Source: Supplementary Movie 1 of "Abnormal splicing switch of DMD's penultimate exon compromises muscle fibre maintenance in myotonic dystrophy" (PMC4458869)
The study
The authors ask what the developmentally regulated splicing of exon 78 of the dystrophin gene, which sets the C-terminal tail of the protein, means for muscle. In zebrafish they inject an antisense morpholino at the 1-4 cell stage to force skipping of dmd exon 78, and compare these embryos with controls. Other parts of the study use mice and human muscle cells.

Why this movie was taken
It is the control recording of the touch-evoked escape test, for comparison with morpholino-injected embryos filmed in other movies. The test is done at 48 h post-fertilization: the embryo is touched lightly at the level of the tail with a pincer. Single panel, low-magnification transmitted-light view, no fluorescent marker. The caption gives 1 image per 0.2 s; whether each of the 47 file frames is one such image is not certain. No clock or scale bar is visible in the two frames checked. The paper does not say whether the controls were uninjected or given a control injection.

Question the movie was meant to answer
How does a control embryo behave in the touch test, before and after the touch?

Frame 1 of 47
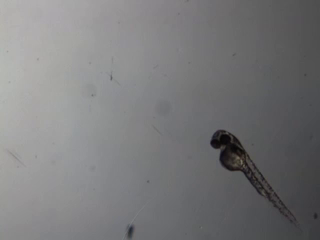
This control zebrafish embryo, at 48 h, is an intact sensory-motor system: skin touch receptors, spinal cord and hindbrain circuits, and the segmented muscle blocks of trunk and tail. From other work, a touch on the tail excites Rohon-Beard neurons, whose cell bodies lie in the spinal cord. They drive interneurons, including hindbrain escape neurons, and then motor neurons that contract one side of the body before the two sides alternate into swimming. Dystrophin matters at the output end: in zebrafish embryos it concentrates where muscle fibres attach to the myosepta (PMC4471274), linking the internal actin skeleton to the matrix so that fibres hold under load. Exon 78 sets its C-terminal tail, so this embryo gives the behaviour against which exon 78-skipped embryos will be judged.

The embryo is out of its chorion, with heavily pigmented eyes, melanophores along the trunk and tail, and a large yolk that still feeds it, all fitting its stated age. The trunk is straight from behind the head to the tail, so the muscle is probably relaxed, and no pincer is touching it. The fish lies tilted partly onto its flank, with both eyes and the yolk in view, so a slight sideways bend would be foreshortened. It appears to be at rest before the stimulus, though one frame cannot prove that it is still.

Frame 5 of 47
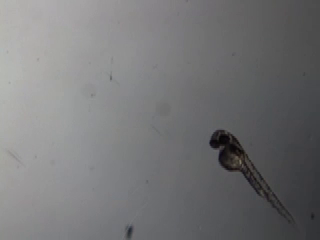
The embryo stays at rest: its motor circuit is producing no swimming, and its trunk muscle shows no visible bend to either side. Head, yolk and tail keep the same posture and heading in every frame. The tiny shift is shared by settled specks and is larger on the fish's side of the dish, so the light path through a slightly disturbed water surface probably changed and the fish itself did not move. This supports the earlier reading of a resting embryo. From other work, the spontaneous coiling of the first day has ceased well before 48 h (by 30-34 h in PMC4904276), and embryos mostly lie quiet until something excites their sensory neurons. The spinal circuit is probably in that quiet state here, with no pincer yet in view.

If the captioned 0.2 s per image applies, these frames cover about 0.8 s. A single twitch lasting tens of milliseconds could fall between images, but a swimming bout would have left the embryo displaced. This stillness is the baseline for the touch response.

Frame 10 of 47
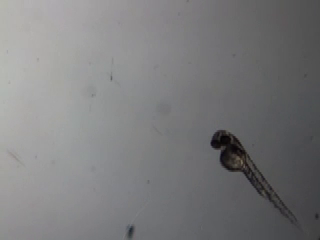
The control embryo is still at rest, with no escape or swimming bout begun. Head, yolk and trunk keep the same posture and heading and the trunk muscle bends to neither side. The slight back-and-forth shift grows toward the tail and is shared by settled marks beyond it, so it is probably distortion through a moving water surface, not movement driven by muscle. A dark edge reaches the margin of the view in the latest images. It may be the pincer's tip, but it is still more than a tenth of a body length from the tail.

The longer quiet strengthens the resting reading: if the captioned 0.2 s per image holds, the embryo has now gone about 1.8 s from the first frame without a visible bout, although a very brief twitch between images could still be missed. The motor neurons are probably not driving strong contraction, so the dystrophin-anchored fibre ends are carrying little load. Stillness alone therefore says nothing about how well this muscle performs; that needs the touch.

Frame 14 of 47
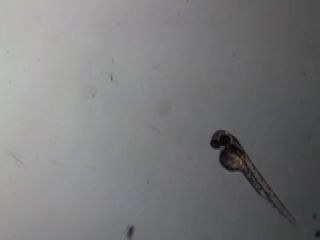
The control embryo remains at rest while the pincer probably waits at the edge of the view, and its motor circuit starts no visible escape or swimming. The trunk and tail stay straight and the heading is unchanged; the small shifts are again shared by settled specks, so the muscle is not moving the body. If the captioned 0.2 s per image holds, this quiet now spans about 2.6 s from the first frame.

A dark, blurred tip hovers beyond the tail in each of these images, about a tenth of a body length from it. It is probably the pincer, and the water near it darkens slightly in the latest frame, as if the surface were disturbed. No contact is seen, and the embryo has not visibly reacted to its nearness. That would fit a response that waits for the skin's touch neurons to be excited, though nothing here measures how much water movement or shadow reached the fish.

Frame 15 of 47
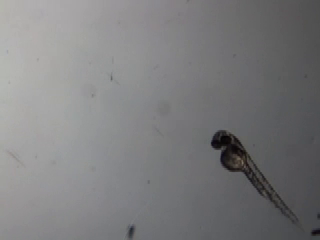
The control embryo has still not launched an escape, although something that is probably the pincer is now close to its tail tip. Its dark tip has become sharper and reaches further toward the tail than in the previous frame, to within about 6% of a body length. A second dark spot beside it has been in the dish since the start and is probably debris. Contact with the skin cannot be seen.

The whole embryo appears to shift slightly tailward without bending, more at the tail than at the head. Settled marks shift the same way, most near the tool and hardly at all far from it, so the pincer probably changed how the water surface bends the light and the fish stayed put. The trunk muscle shows no one-sided contraction. Either the touch neurons have not yet been excited enough, or contact is too recent for a response. From other work, escapes start within tens of milliseconds, so a lasting delay after real contact would be unexpected.

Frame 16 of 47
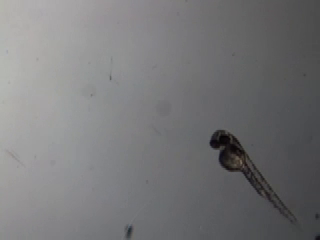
The control embryo still has not begun an escape: its trunk and tail stay straight, its heading is unchanged, and no one-sided bend appears. It appears to shift slightly headward, but settled specks shift in the same direction, least on the far side of the dish, so the view through the water was probably disturbed and the muscle did not push the fish.

The probable pincer prong that had reached toward the tail tip has drawn back a little, leaving clear water between them. If one image is 0.2 s, an escape triggered at the previous frame should already show as a bend or displacement. The embryo has therefore probably not yet received a touch strong enough to excite its Rohon-Beard neurons and recruit the escape circuit. A brief or very light contact between images cannot be excluded. A failure of muscle is a poor explanation here, because no effective stimulus has been seen.

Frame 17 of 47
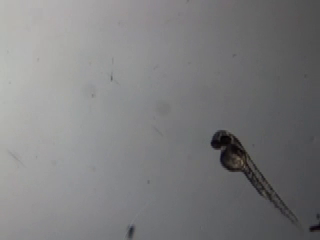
The control embryo remains at rest as the probable pincer returns to its tail: no side of the trunk muscle contracts, and the body keeps its straight line and heading. The small shift tailward is matched by specks across the dish, so it is not swimming. The dark prong that had drawn back now lies just beyond the visible tail tip, more sharply outlined than before, which strengthens its reading as the tool.

A narrow gap seems to remain, but the tail's edge is a thin, transparent fin fold that is hard to see at this magnification. From other work, sensory endings of Rohon-Beard neurons branch in the skin here, so the prong could reach them before it appears to meet the tail. The touch circuit has probably not yet been effectively excited, or contact is too recent for muscle to have responded. The quiet therefore still says nothing about the strength of the dystrophin-anchored fibres.

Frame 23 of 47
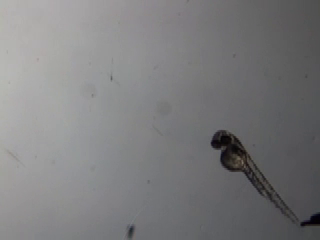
The control embryo is still at rest, but the pincer has now reached the end of its tail, so its touch circuit is probably at the point of being excited. The prong drew back, then advanced over several images and now meets the visible tail tip. This controlled advance settles that it is the tool. The trunk remains straight and its heading unchanged, so no muscle block has visibly shortened on one side.

The approach alone has not set off an escape, which supports the earlier idea that this response waits for skin contact. It also makes the gap left by the prong earlier likely to have been real, with no effective touch then. If contact is happening now, Rohon-Beard endings in the fin fold may be firing already, with the motor output still to follow. A touch too light to excite them, or overlap without contact in this flat view, is also possible. The next images should separate these.

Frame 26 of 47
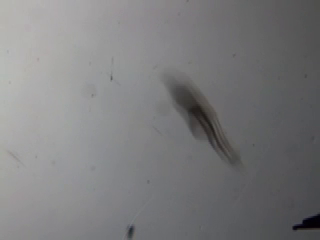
The control embryo has launched its escape: the touch has probably excited its Rohon-Beard neurons, and its motor circuit is now driving the trunk muscle to propel it headward, away from the pincer. It stayed straight and still for two more images while the prong edged slightly further onto the tail. Within the next interval the prong was pushed forward by about 4% of a body length, its largest step since meeting the tail, and the fish moved roughly 0.6 body length. A firmer touch in that interval is therefore the likeliest trigger, though the order of push and flight inside it cannot be seen.

The trunk forms a shallow S with several overlapping outlines, as expected if left and right muscle blocks contract alternately while each exposure records more than one position. The body axis turned only about 6 degrees and no large C-bend is seen. A brief one could have been missed, although in other work posterior stimuli evoke forward swimming with only a small change of direction (PMC4904276). If one image is 0.2 s, the mean speed is at least 3 body lengths per second, so the fibres and their dystrophin-anchored ends are now under real load.

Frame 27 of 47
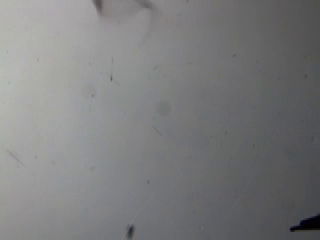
The control embryo is sustaining its escape: its motor circuit keeps driving the trunk muscle after the first push, and the fish has swum almost out of view. Only blurred parts, probably of the trunk and tail, remain at the edge of the field, more than one body length along its earlier heading. The pincer and specks have hardly moved, so the fish was neither towed nor carried by flow.

Two separated dark streaks with a faint arc between them probably record the tail near opposite extremes of a beat within one exposure, though a single strongly bent tail could look similar. Either reading fits vigorous, large-amplitude contraction. From other work, spinal circuits alternate left and right output in this way after the touch itself has ended.

If one image is 0.2 s, the mean speed exceeds 5 body lengths per second. The muscle and its attachments are transmitting useful force, but this does not isolate dystrophin's contribution, and the bout's end may go unseen.

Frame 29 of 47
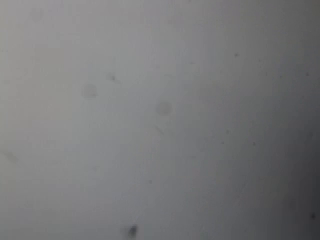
The control embryo has carried its escape out of the field, so its motor circuit kept the swim going at least until its body had nearly left. The trunk and tail still at the edge last time are gone in the very next image, and the pincer withdraws, leaving the view by the current one. The specks blur as the tool leaves, probably because it disturbs the water surface, but an object the size of the head, yolk or trunk would still show. Two small dark spots remain, both in the dish since before the escape, so the fish is truly absent.

If one image is 0.2 s, it went from stillness to out of view in at most about 0.6 s. Its last short stretch could be tail beats or a brief coast; from other work, water drag stops embryos of this size soon after beating ends. Muscle and its attachments therefore sustained a fast escape over more than one body length, a useful control benchmark. The bout's duration, its end and any fatigue cannot be judged from here.

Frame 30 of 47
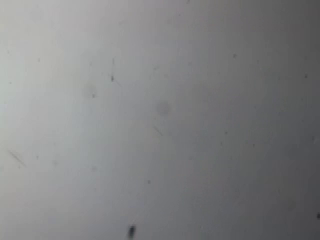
The control embryo remains out of view, so this interval shows nothing new about its motor circuit or muscle. The image has cleared and fine specks are sharp again, yet no head, yolk or trunk is recognisable, which is better evidence that it left than the blurred image before.

The two small dark spots left at the margins are not parts of the fish: both were in the same places while it lay at rest, and are probably debris or marks. One appears to slide outward now, but it did the same while the pincer was approaching, so this is probably the view settling as the water surface calms.

The embryo has not visibly returned. It may still be swimming, or resting beyond the field after its escape circuit fell quiet. Its absence confirms the displacement produced by the escape, but not how long muscle kept contracting.

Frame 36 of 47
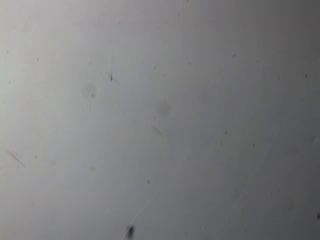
The control embryo stays out of view throughout this interval, so nothing new can be read about its motor circuit or muscle. No head, yolk or trunk re-enters, and if the captioned 0.2 s per image applies, the fish has now been absent for about 1.6 s since it was first missing. It has therefore not turned back into the field within that time. It may have settled outside the view once its spinal circuit fell quiet, or it may still be swimming; from other work, touch-evoked bouts at this age last a few seconds (PMC13642170), so neither can be favoured yet.

The dark spots at the margins hold their places along with the settled specks. The faint lines look like marks on the dish, not a trace left by the swimming embryo.

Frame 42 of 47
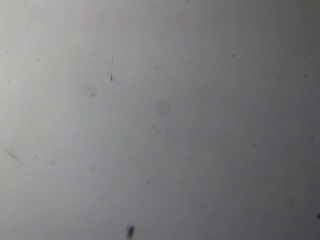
The control embryo has not come back into view, so this interval adds nothing direct about its motor circuit or muscle. No head, yolk or trunk appears in any image, and the dark spots at the margins stay fixed with the settled specks, as marks or debris would.

If the captioned 0.2 s per image holds, the embryo has now been absent for about 2.8 s since it was first missing. That fits a directed escape that took it away from the touch and then ended in rest elsewhere in the dish, but swimming on outside the field would look the same. The absence therefore cannot be used to score bout length or fatigue. The useful control evidence remains the fast departure itself, made with muscle that was visibly able to bend the trunk and propel the body.

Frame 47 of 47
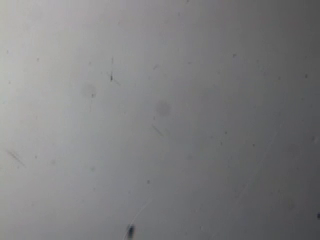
The control embryo stays out of view to the end of the movie, so this interval shows nothing new about its motor circuit or muscle. No head, yolk or trunk re-enters, and the settled specks and marginal dark spots keep their places. If the captioned 0.2 s per image holds, it has been absent for about 3.8 s since it was first missing. With bouts of a few seconds known at this age (PMC13642170), it may be resting elsewhere in the dish by now, but the movie cannot show that.

Taken whole, this embryo lay still for nearly 5 s by the same timing, showed no visible reaction to the pincer's approach, then escaped headward from the touched tail and left the field within about 0.6 s. That output requires working touch neurons, motor circuits and trunk muscle together. An exon 78-skipped embryo that responded weakly could be failing at any of these steps, so the test alone would not place the fault in dystrophin-anchored fibres. One fish and one effective touch also cannot show how much controls vary.

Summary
A touch-evoked escape needs three linked parts. Skin touch neurons detect contact, hindbrain and spinal circuits shape the response, and trunk muscle bends the body. From other work, Rohon-Beard neurons supply the touch input, and dystrophin links muscle fibres to the matrix at the myosepta (PMC4471274).

If one image is 0.2 s, this control embryo lay straight and showed no swimming from 0 to 4.8 s (frames 1-25). The pincer's probable tip came into view by about 1.6-2.0 s (frames 9-11), neared the tail at 2.8 s (frame 15), drew back and returned, and met the visible tail tip by 4.2-4.4 s (frames 22-23). Small shifts of the resting fish before this were shared by settled marks and were probably distortion through disturbed water. At 5.0 s (frame 26) the pincer had been pushed further forward and the embryo had moved about 0.6 body length headward with its trunk in a shallow S. At 5.2 s (frame 27) only blurred parts, probably trunk and tail, remained at the edge. It was gone by 5.4 s (frame 28) and had not returned at 9.2 s (frame 47). The motor circuit therefore kept driving the muscle after the first push, but the end of the bout was unseen.

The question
The movie answers this partly. Before effective touch, this control embryo rests quietly and does not visibly react to the pincer's approach (frames 1-23). Once the pincer presses on the tail, it swims rapidly headward (frames 26-27) and leaves the field (by frame 28, confirmed once the image clears at frame 30). The basic contrast, rest and then vigorous escape, is clear.

The exact moment of contact, the latency, the first bend and the end of swimming are not resolved. The frame interval is uncertain, and one fish shows no variation between controls. With no exon 78-skipped embryo here, the movie supplies a benchmark and does not test dystrophin's role. In the companion recording, a moderate morphant also responds but turns repeatedly and is still in view more than 20 images later, where the control swam straight out in about three; that is one fish each.

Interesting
First, the embryo stayed still while the prong met and overlapped its visible tail tip for at least 0.4 s (frames 23-25), then left in the interval when the prong was pushed further by about 4% of a body length (frame 26). Its touch neurons may need firmer contact, or the two may only have overlapped in this flat view; the pincer also overlaps the tail for several images without response in the companion movies. Confidence is low. A calibrated filament, filmed from the side with calcium imaging of Rohon-Beard neurons, would test this.

Second, it escaped with its body axis turned only about 6 degrees and no visible large C-bend (frame 26). This fits other work in which posterior stimuli favour forward swimming over a strong turn (PMC4904276). Confidence is moderate for the heading and low for the missing bend, which could fall between images. Filming at 500-1,000 frames per second, comparing head with tail touch and ablating Mauthner cells would help.

Third, the fish covered more ground in the second interval than in the first, with blur suggesting wide tail beats (frame 27). The first interval includes an unknown wait before onset, so this does not show acceleration, but it does show that strong drive to the muscle continued. Confidence is low to moderate. High-speed tracking in a larger dish, paired with motor nerve recordings and direct muscle stimulation, would separate neural drive from muscle strength.

